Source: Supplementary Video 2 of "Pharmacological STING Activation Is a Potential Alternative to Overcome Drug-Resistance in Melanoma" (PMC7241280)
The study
The authors treat cultured human melanoma cells with the small-molecule STING agonist diABZI, with the BRAF inhibitors dabrafenib or vemurafenib, or with combinations, and examine STING signalling, the antioxidant regulator NRF2, and cell proliferation, migration and viability.

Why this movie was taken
It is one of six time-lapse movies comparing untreated and drug-treated cultures. By file number and the supplement list, it shows C32 cells (BRAF V600E mutant) given dabrafenib alone (listed as 0.6 nM); no label in the frames confirms the treatment. Cells were seeded in an 8-well chamber slide the day before drug was added. This is a single-panel greyscale transmitted-light view, with no fluorescent marker described, taken at 10X on a CellVoyager CV1000. The methods give one image every 20 min over 24 h; no clock or scale bar is visible, and some frames in the file are repeats.

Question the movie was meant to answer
How do the number, shape and behaviour of C32 cells change, if at all, over about a day in dabrafenib alone?

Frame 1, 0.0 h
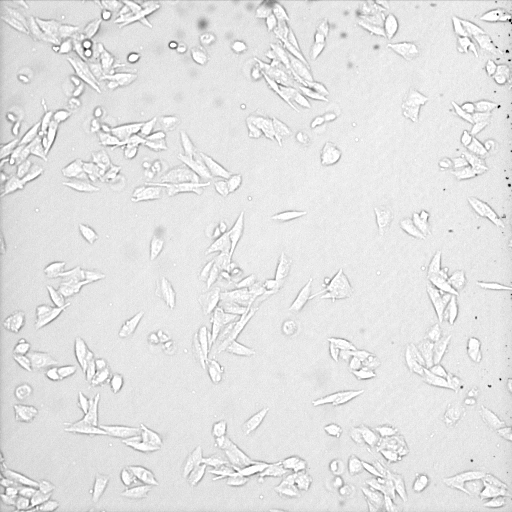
These C32 melanoma cells carry BRAF V600E, a kinase that signals as a monomer without needing upstream RAS input. It keeps MEK and ERK active, and in melanoma cells generally that drives cyclin D1 expression and entry into the cell cycle, supports survival and influences cell shape and motility. Dabrafenib occupies the mutant kinase's ATP site. The listed 0.6 nM is close to its reported biochemical half-inhibitory concentration, so ERK output in living cells may be only partly suppressed. The movie asks whether that dose changes division, survival, shape or movement within a day, roughly one cell cycle or less, so slowed proliferation could be hard to see.

At the start the culture looks established and mostly healthy. Most cells have attached and spread, many as tapered, bipolar spindles and others as broader polygons, implying working adhesions and a polarised cytoskeleton. They sit singly or in small clusters, often aligned side by side, with much bare substrate left for migration and growth. A minority are rounded; these could be mitotic, poorly attached or dying, and one frame cannot separate them. Clumps of small round bodies, as among the isolated spindles in the close-up, probably are blebbing or fragmented cells. Contrast is purely optical, so ERK activity itself is not visible.

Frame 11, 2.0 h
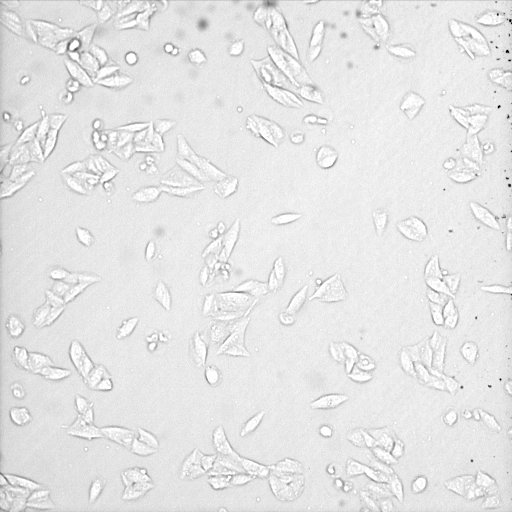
The cells are re-spreading and packing together rather than moving away or dying in number. Within clusters, narrow overlapping spindles broaden into flatter, wider cells, and neighbours close the gaps until several groups become smooth-edged islands, as in the central group and the broad lobe low in the culture. Some of this occurs in the first half hour and the rest builds gradually. Actin-driven protrusion, new substrate adhesions and cell-cell contact probably produce it.

Dabrafenib can lower ERK signalling quickly in other BRAF-mutant cells, but recovery from cooling or medium change would look much the same, so the starting spindle shapes may partly have been temporary retraction. Many isolated spindles stay slender and near their starting places, so migration is modest. A few cells round up, including one below the central group, but I see no clear completed division. The clumps of small round bodies do not re-spread, supporting the idea that they are dying or dead.

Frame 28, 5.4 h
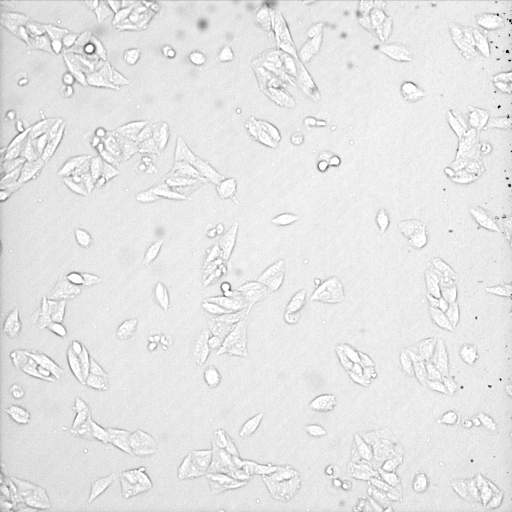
C32 cells are still entering and completing mitosis several hours into the recording, so this dose has not blocked division outright. The isolated round cell right of the upper centre contracts into a compact sphere by 3.6 h and is two equal spheres by 4.2 h, most simply read as cytokinesis. A similar pair appears at the top of the central group by 4.8 h. Cells in two right-hand groups round up briefly, but their outcomes are harder to follow. Cells dividing this early had probably passed the G1 checkpoint before drug exposure, so ERK inhibition could still cut later divisions. The isolated pair has barely re-spread by 5.4 h, so a dying cell splitting into two bodies is not fully excluded.

Clusters keep compacting into smooth, lens-shaped islands, notably at the left edge, probably through cell-cell adhesion and shared edge tension. Lone spindles hardly migrate. The rounded cell below the central group stays undivided, arguing against ordinary mitosis there. I see no wave of death.

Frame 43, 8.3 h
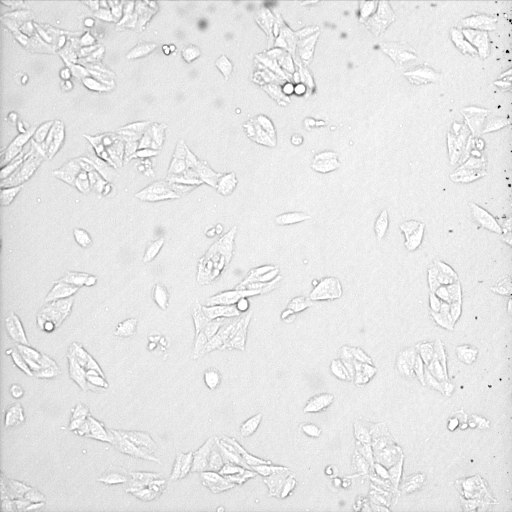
C32 cells are still dividing, and the daughters are surviving and reattaching. The isolated pair right of the upper centre, left uncertain earlier, flattens into a spread doublet by about 7.3 h, some 3 h after it formed, which makes cytokinesis far more likely than a dying cell breaking in two. In the left-hand group, two cells split about 40 min apart, one by 6.0 h and its neighbour by 6.7 h. In the top central cluster, one cell contracts from 6.7 h, is a sphere at 7.3 h, elongates at 7.9 h and is a doublet at 8.3 h. That is mitotic rounding, probable anaphase and cleavage in under two hours, so mitosis itself is not obviously stalled. Another cell has just rounded in the central group.

These cells probably committed to division before any ERK suppression took hold, so fewer G1 entries could still show later. Death remains sporadic: a pair of small refractile bodies near the top, unattached since the start, shrinks and becomes three by 7.3 h, probably apoptotic fragmentation of cells already lost. Islands otherwise remodel in place.

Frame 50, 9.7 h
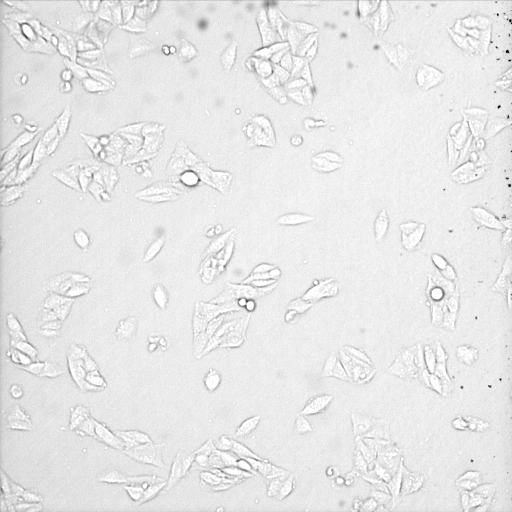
C32 cells are still entering mitosis nearly ten hours in, and earlier daughters are rejoining their islands. In the top central cluster, the pair from the last division re-spreads unevenly: one daughter flattens while its sister stays spherical to 9.1 h, then both merge into the sheet by 9.5 h, so adhesion recovers in about an hour. The rounded cell in the central group is a doublet by 9.5 h.

In the close-up, a flat cell thickens from 9.1 h, becomes a tapered lens at 9.5 h and is nearly spherical at 9.7 h, with its neighbours still in place. CDK1-driven loss of substrate adhesions and cortical actomyosin tension probably pull it in. Another rounds in the right-hand island, and cells there and at upper left become compact ovals, perhaps following.

These entrants were probably already in S or G2 when the drug was added, so a G1 block remains untested. Death stays sporadic; the round cell below the central group has still not divided.

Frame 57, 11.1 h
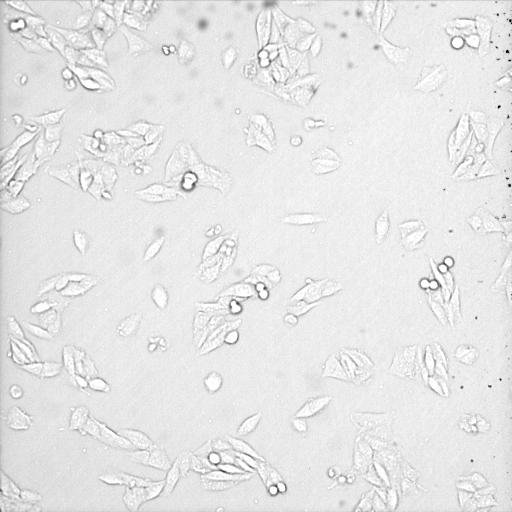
C32 cells go through a burst of divisions here, so mitotic entry, spindle assembly and cleavage all remain intact at about 11 h. The right-hand island's two compact cells did enter mitosis: they are spheres by 10.1 h and two doublets by 10.7 h. In the upper part of the central group, one cell goes from thick lens to doublet between 10.1 and 10.7 h, and the top central and lower clusters each add a division by 11.1 h. Two other spheres are less clear. The one between the flat neighbours is two-lobed by 10.7 h, about an hour after rounding, and the upper-left oval rounds by 10.1 h and is two-lobed by 11.1 h, but in neither do the lobes separate.

Five clear divisions and two possible ones in 1.4 h suggest robust cycling. Rounded cells also begin to accumulate at about this time in the untreated culture, so slight synchrony from plating or medium change probably sets the timing. Brief rounding implies the spindle checkpoint is satisfied promptly. These cells may still have passed G1 before ERK inhibition, so later entry is the informative test. I see no rise in death.

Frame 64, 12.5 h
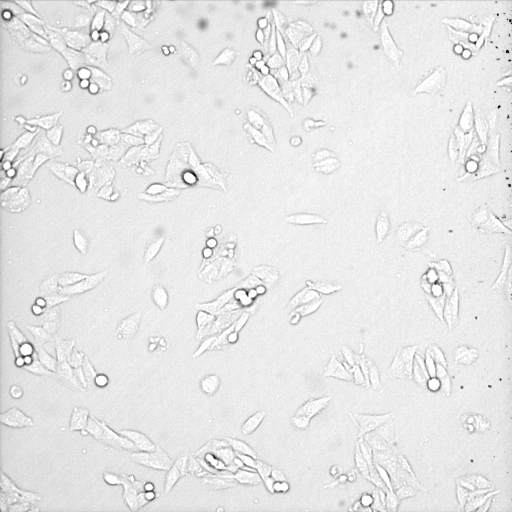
C32 cells continue the mitotic burst, adding at least eight divisions by 12.5 h. In the small cluster above the central group, a flat cell thickens by 11.5 h and is two spheres by 12.1 h. A left-hand cell rounds by 11.9 h and cleaves by 12.5 h. Mitosis therefore stays quick, so the many round cells reflect frequent entry, not arrest. Partial synchrony from plating could explain the wave. Those entering now were probably in S phase at drug addition, perhaps close to G1 exit, so the test of a G1 block is only beginning.

The cell between flat neighbours stays ambiguous: its two lobes become one tall oval from 11.9 h, so its division is unproven. The upper-left two-lobed cell likewise becomes a single oval by 11.9 h. Furrow regression, or one daughter stacked over its sister, could explain both. An unusually large sphere in the central group turns irregularly lobed by 12.5 h, possibly an abnormal cleavage or overlap with neighbours. Daughters again re-spread unevenly, and death has not visibly risen.

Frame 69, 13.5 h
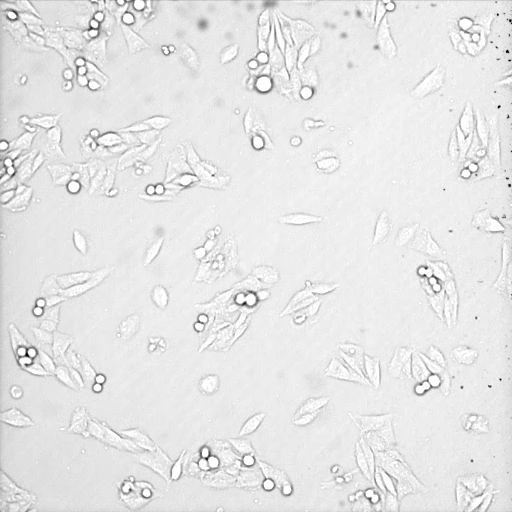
C32 cells are still dividing briskly at 13.5 h, adding at least seven cleavages. The lens-shaped cell beside the flat group is spherical at 12.9 h and two cells by 13.1 h. In the lower part of the central group, a flat cell rounds by 12.9 h and cleaves by 13.5 h. Spindle assembly, anaphase and the contractile ring therefore still work promptly. If S, G2 and M together take about 11 to 13 h, as in many cultured lines, some of these cells were near the G1/S boundary at drug addition, so a complete, immediate G1 block looks less likely. Slower entry remains possible.

The tall oval between flat neighbours re-spreads into one visible lens from 13.1 h; it has left mitosis, but a second daughter remains unseen. The lobed sphere in the central group resolves into two similar bodies, weakening the abnormal-cleavage reading. One cell in the top central cluster rounds unusually large, possibly polyploid. Death has not visibly risen.

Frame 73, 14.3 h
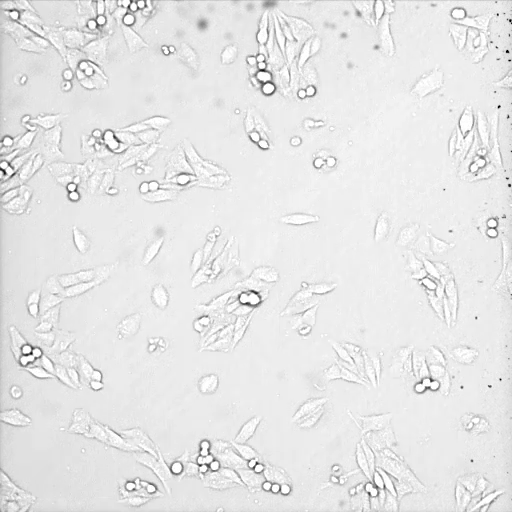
C32 cells are still dividing at 14.3 h, with at least seven new cleavages. If S, G2 and M take 11 to 13 h here, some entrants were probably in G1 at drug addition, further weakening the case for a complete early block; slower entry remains possible.

Spheres in the left-hand group, the top central cluster and the small group below it have become doublets by 13.9 h. A polygonal cell at the right edge rounds by 14.1 h and is two cells by 14.3 h, so anaphase and cleavage remain fast. The unusually large cell stays spherical through 14.1 h, then splits into two large bodies. That fits one bipolar division of an oversized, possibly polyploid cell, though chromosome content is invisible.

The isolated flattened cell, or sister pair, right of the upper centre becomes two spheres with a small body between them within about 20 min, without a visible single sphere. This could be division, or sisters retracting or dying. Elsewhere daughters re-spread into their islands, with no visible rise in death.

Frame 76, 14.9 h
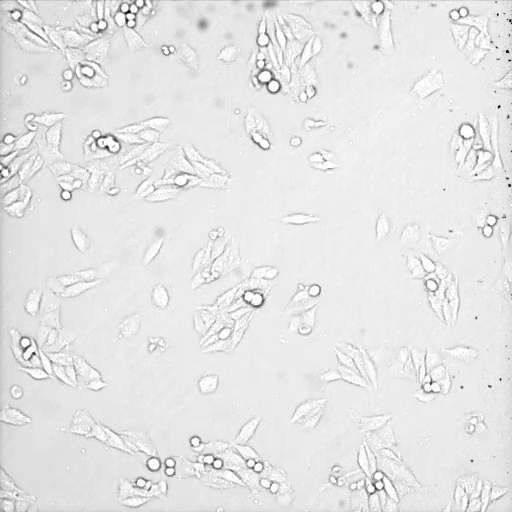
C32 cells are still both completing and entering mitosis near 15 h, so if the cycle timing assumed earlier holds, some probably crossed from G1 into S with dabrafenib present. In the lower cluster, the sphere at the end of the cell chain cleaves by 14.5 h, while the tapered cell beside it thickens and is itself a sphere by 14.9 h. The round cells at the upper right and in the top-left group also split by 14.5 h. New spheres form in both right-hand groups and at the top edge, and a flat cell just right of the central group rounds within about 20 min.

Daughters reattach more slowly than mothers round up: doublets in the left-hand, lower-left and central groups lose their spherical shape only about 1 to 2 h after cleavage, and one left-hand pair has a flat daughter beside a still-round sister at 14.9 h. Rebuilding substrate adhesions after mitosis probably takes that long. The uncertain isolated pair re-spreads into flat lobes by 14.9 h, which argues against death; division and temporary retraction both remain possible. The two large bodies in the top central cluster stay round. I see no increase in death.

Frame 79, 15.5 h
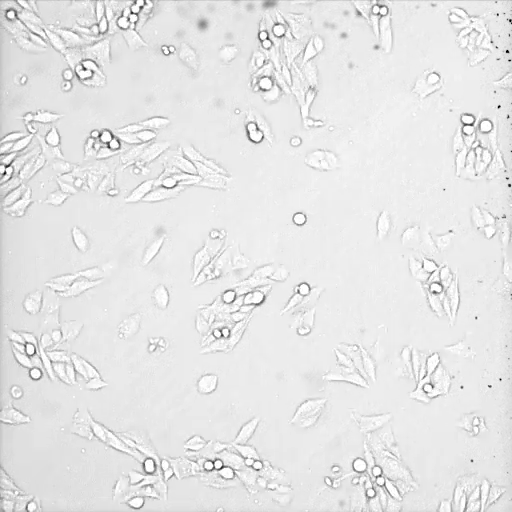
C32 cells keep entering and completing mitosis at 15.5 h, so dabrafenib at this dose has not visibly shut off the supply of dividing cells. The lone spindle right of the centre is still stretched out at 15.3 h but is a smooth sphere by 15.5 h. With no neighbours attached, it is probably rounding through its own adhesion loss and cortical tension; mitosis is likely, though only cleavage would prove it. New spheres also form in the lower right, upper right and left-hand groups.

Earlier spheres cleave at the top edge, in the upper right-hand group and low in the central group, while the chain-end sphere in the lower cluster elongates, probably in anaphase.

Reattachment varies even between pairs of the same age: the right-edge doublet and the two large sisters in the top central cluster all formed at 14.3 h, and by 15.5 h the right-edge pair has spread while only one large sister has flattened. The uncertain isolated pair has now settled into a flat lens, further weakening the death reading. I see no rise in death.

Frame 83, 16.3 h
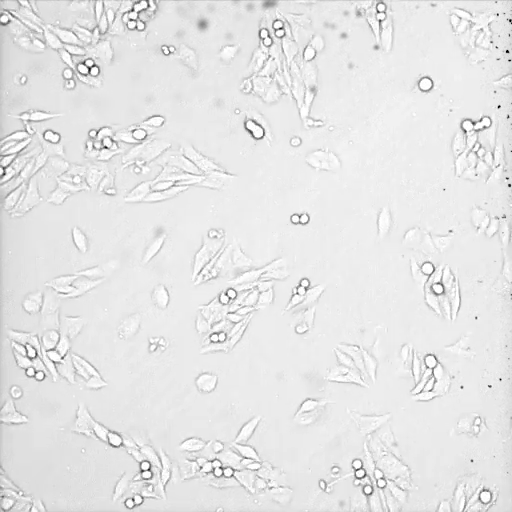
C32 cells sustain a high division rate at 16.3 h, with at least nine new cleavages in under an hour. The lone spindle right of the centre, still a sphere at 15.9 h, is two similar, closely touching spheres by 16.3 h, about an hour after it was last stretched out. Cleavage is the simplest reading, and neighbour contact is clearly not needed for rounding. In the lower cluster, the elongated chain-end cell cleaves by 15.9 h and the round cell below it by 16.3 h.

New spheres in the chain, both right-hand groups and the lower-right corner refill the mitotic pool. This continued entry favours G1 passage in drug, though modest slowing could be judged only by comparison with untreated cells.

The second large sister in the top central cluster has flattened by 15.9 h, so both regained adhesion within about 1.6 h of cleavage, an ordinary delay in this culture. A bilobed refractile body below that cluster only lengthens; late cleavage, slow reattachment or dying cells could explain it. I see no general rise in death.

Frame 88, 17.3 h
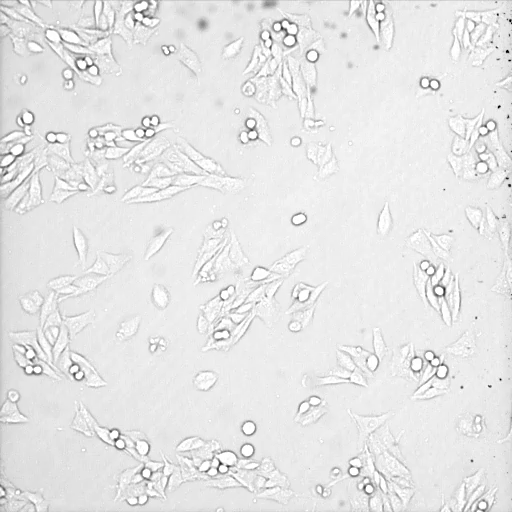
C32 cells are still entering and completing mitosis at 17.3 h, with at least eight new cleavages, so the supply of dividing cells has not visibly fallen. The thick lens at the edge of the small pair in the lower right rounds by 16.7 h, is two cells by 16.9 h and is re-spreading by 17.3 h. Above the lower cluster, a lone spindle and the flat edge cell it touches retract together between 16.7 and 16.9 h and become spheres. The spindle has stood apart since the start, so they are not daughters of any division seen here; coincidence, a shared local cue or mechanical release through their contact could explain the joint timing.

Two outcomes need caution. The isolated pair from the lone spindle right of the centre becomes one smooth oval by 17.3 h: the daughters may be pressing together, or the furrow may have regressed. The lone upper-right sphere does cleave without neighbours. The uncertain bilobed body resolves into three smooth bodies beside a flat cell, fitting tripolar division or one cell dividing beside another. I see no rise in death.

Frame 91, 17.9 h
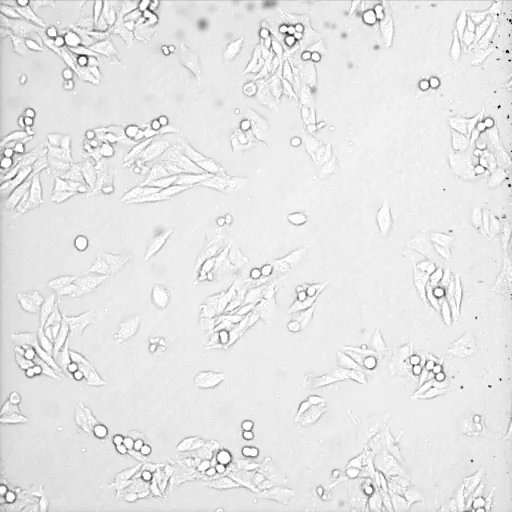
C32 cells are still dividing at a high rate at 17.9 h, with at least nine new cleavages and fresh entries, so dabrafenib at this dose has not visibly emptied the mitotic pool. The two spheres above the lower cluster, which rounded together, both become doublets between 17.7 and 17.9 h, about an hour later. Equal rounding-to-cleavage times suggest that mitosis itself runs on a consistent clock here, so cells that enter together finish together whatever their kinship. Their differently oriented division axes suggest each spindle positions itself independently.

The lone left-hand spindle is a thick lens by 17.7 h and a sphere by 17.9 h, most simply another mitotic entry. In the central group, a thick cell becomes two within about 20 min. Doublets in the left-hand and central groups flatten, so adhesion recovery remains intact.

The isolated oval re-spreads into one pointed lens, so it has left mitosis with no second daughter visible. Furrow regression, giving a binucleate cell, is now more plausible, though overlapping sisters remain possible. I see no rise in death.

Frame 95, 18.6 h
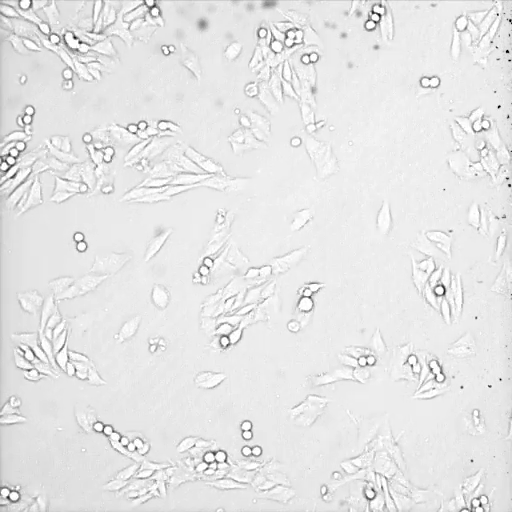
C32 cells keep cycling at 18.6 h, with at least eight new cleavages and fresh mitotic entries, so dabrafenib at this dose still has not visibly drained the dividing pool. The lone left-hand sphere is pinched by 18.2 h and two equal cells by 18.6 h, confirming its rounding as mitosis. In the small group above the central group, a lens-shaped cell is a sphere by 18.2 h and a doublet by 18.6 h.

The large sphere in the lower cluster turns irregularly lobed at 18.2 h, then becomes two smooth spheres by 18.6 h. Cortical blebbing as cytokinesis began could explain that brief distortion; blebbing there did not mean death. A large top-left cell is now similarly distorted, with its outcome unknown.

Doublets in the central and lower-left groups flatten by 18.6 h, so daughters still regain adhesion. The isolated oval spreads wider but remains a single outline, keeping furrow regression plausible. I see no rise in death.

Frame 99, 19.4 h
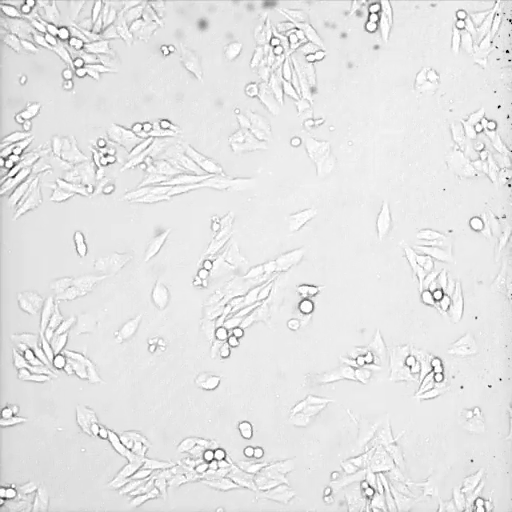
C32 cells are still both dividing and entering mitosis at 19.4 h, with at least five new cleavages, so this dose has not visibly stopped the cycle. The sphere at the edge of the top-right group is two cells by 19.0 h, and one in the top central cluster splits by 19.2 h. Low in the central group, a thick lens rounds up and cleaves by 19.2 h, while a larger sphere beside it is still undivided at 19.4 h. The distorted top-left cell resolves into smooth round bodies, fitting transient blebbing around cleavage rather than death. A flat spindle at the right edge thickens by 19.0 h and is a sphere by 19.2 h; cells in the lower-left and right-hand groups round too.

The lone left-hand sisters re-spread end to end into one waisted spindle, while an isolated doublet above the lower cluster becomes an oval. Sisters can therefore share an outline as adhesion returns, which weakens the furrow-regression reading of the earlier oval without excluding it. The isolated upper-right doublet, formed at 17.3 h, flattens broadly. I see no rise in death.

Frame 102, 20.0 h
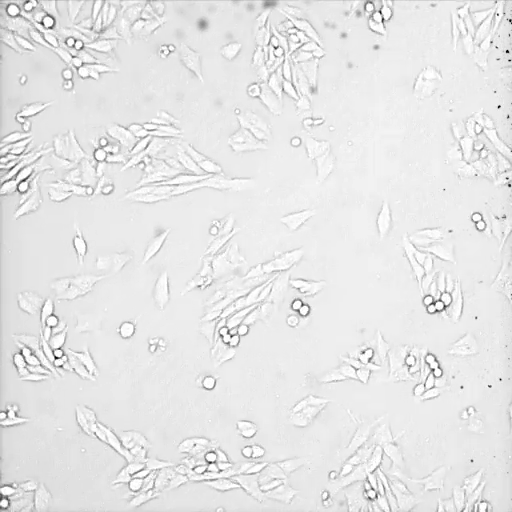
C32 cells are still cycling at 20.0 h, but the clearest change is daughters regaining adhesion. Doublets along the top of the large fan-shaped group on the left and at the upper right flatten between 19.4 and 20.0 h, as does the chain of round cells beside the central group, and all rejoin their neighbours, for the most part one to three hours after they formed. Integrin re-engagement and relaxing cortical tension probably drive this.

At least five cells cleave. The sphere just right of the central group, the larger sphere low in that group and one cell in the lower-left group are doublets by 19.6 h; the right-edge sphere, round since 19.2 h, and one in the right-hand group divide by 20.0 h. Entry continues too: a lone tapered cell left of the central group is still spread at 19.8 h and spherical at 20.0 h. The isolated cell below the central group, undivided all day, also contracts from a flat spindle into a sphere by 19.6 h, so it is viable and probably entering its first mitosis here.

The oval above the lower cluster flattens and now shows an internal line, probably the border between sisters, which further weakens furrow regression as the default reading of merged outlines. The lone left-hand sisters now form one slender spindle. I see no rise in death.

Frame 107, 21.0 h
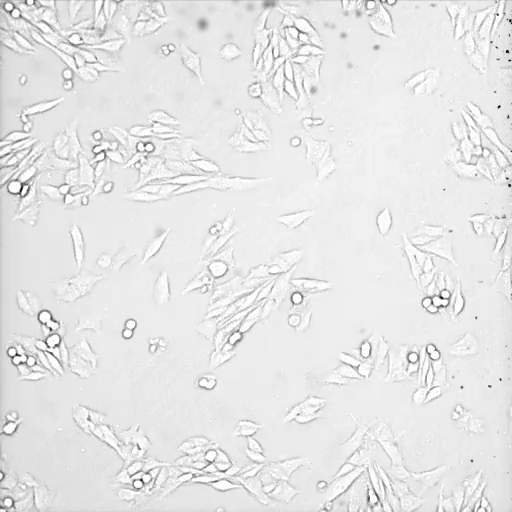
C32 cells are still entering and completing mitosis at 21.0 h, with at least six new cleavages, so dabrafenib at this dose still permits cycling. The lone sphere left of the central group divides between 20.4 and 20.6 h, confirming its rounding as mitosis. In the large fan-shaped group on the left, a flat cell thickens by 20.2 h, is a sphere by 20.6 h and a doublet by 21.0 h, so entry to cleavage still takes about an hour. The isolated cell below the central group, which flattened after its early rounded state and had not divided in 20 h, is two by 20.2 h. Its early rounding was therefore neither mitosis nor death, and it entered division many hours into drug exposure, which argues against a lasting block in that cell.

A large cell in the upper central group rounds into an oversized sphere, possibly a polyploid cell entering mitosis. Four spheres low in that group mostly re-spread, while the doublet to its right appears to keep only one round daughter. The broad upper-right outline now resolves into two lenses, further evidence that merged outlines can hide sisters. I see no rise in death.

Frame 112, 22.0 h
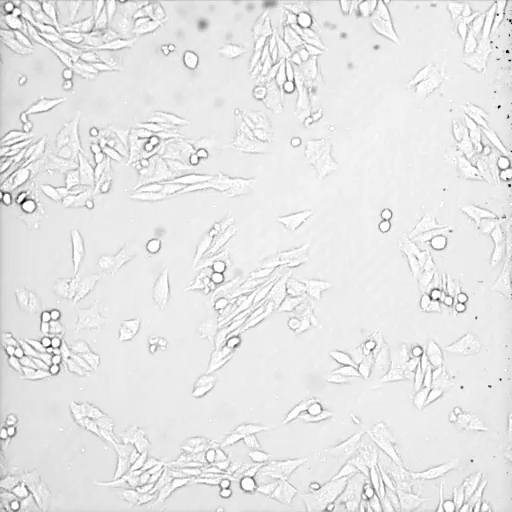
C32 cells are still entering and completing mitosis at 22.0 h, with at least seven new cleavages. Many of these cells were probably in G1 when the drug was added, so a sustained, complete G1 block looks increasingly unlikely; modest slowing cannot be judged without control movies.

The oversized sphere in the upper central group elongates by 21.4 h and is two equal, large cells by 21.6 h, so it completed one bipolar cleavage, whatever its ploidy. The lone lens right of the centre rounds up and divides within the hour, while a spindle in the right-hand group goes from elongated to doublet in about 40 min. At least three divisions occur in the lower-left group. New entry is likely too: the lone spindle left of the central group shortens by 21.6 h and is a sphere by 22.0 h.

The nearby isolated doublet re-spreads between 21.4 and 22.0 h under a single outline, again showing that daughters can merge in appearance. The static clump of refractile bodies beside it is probably dead; I see no rise in death.

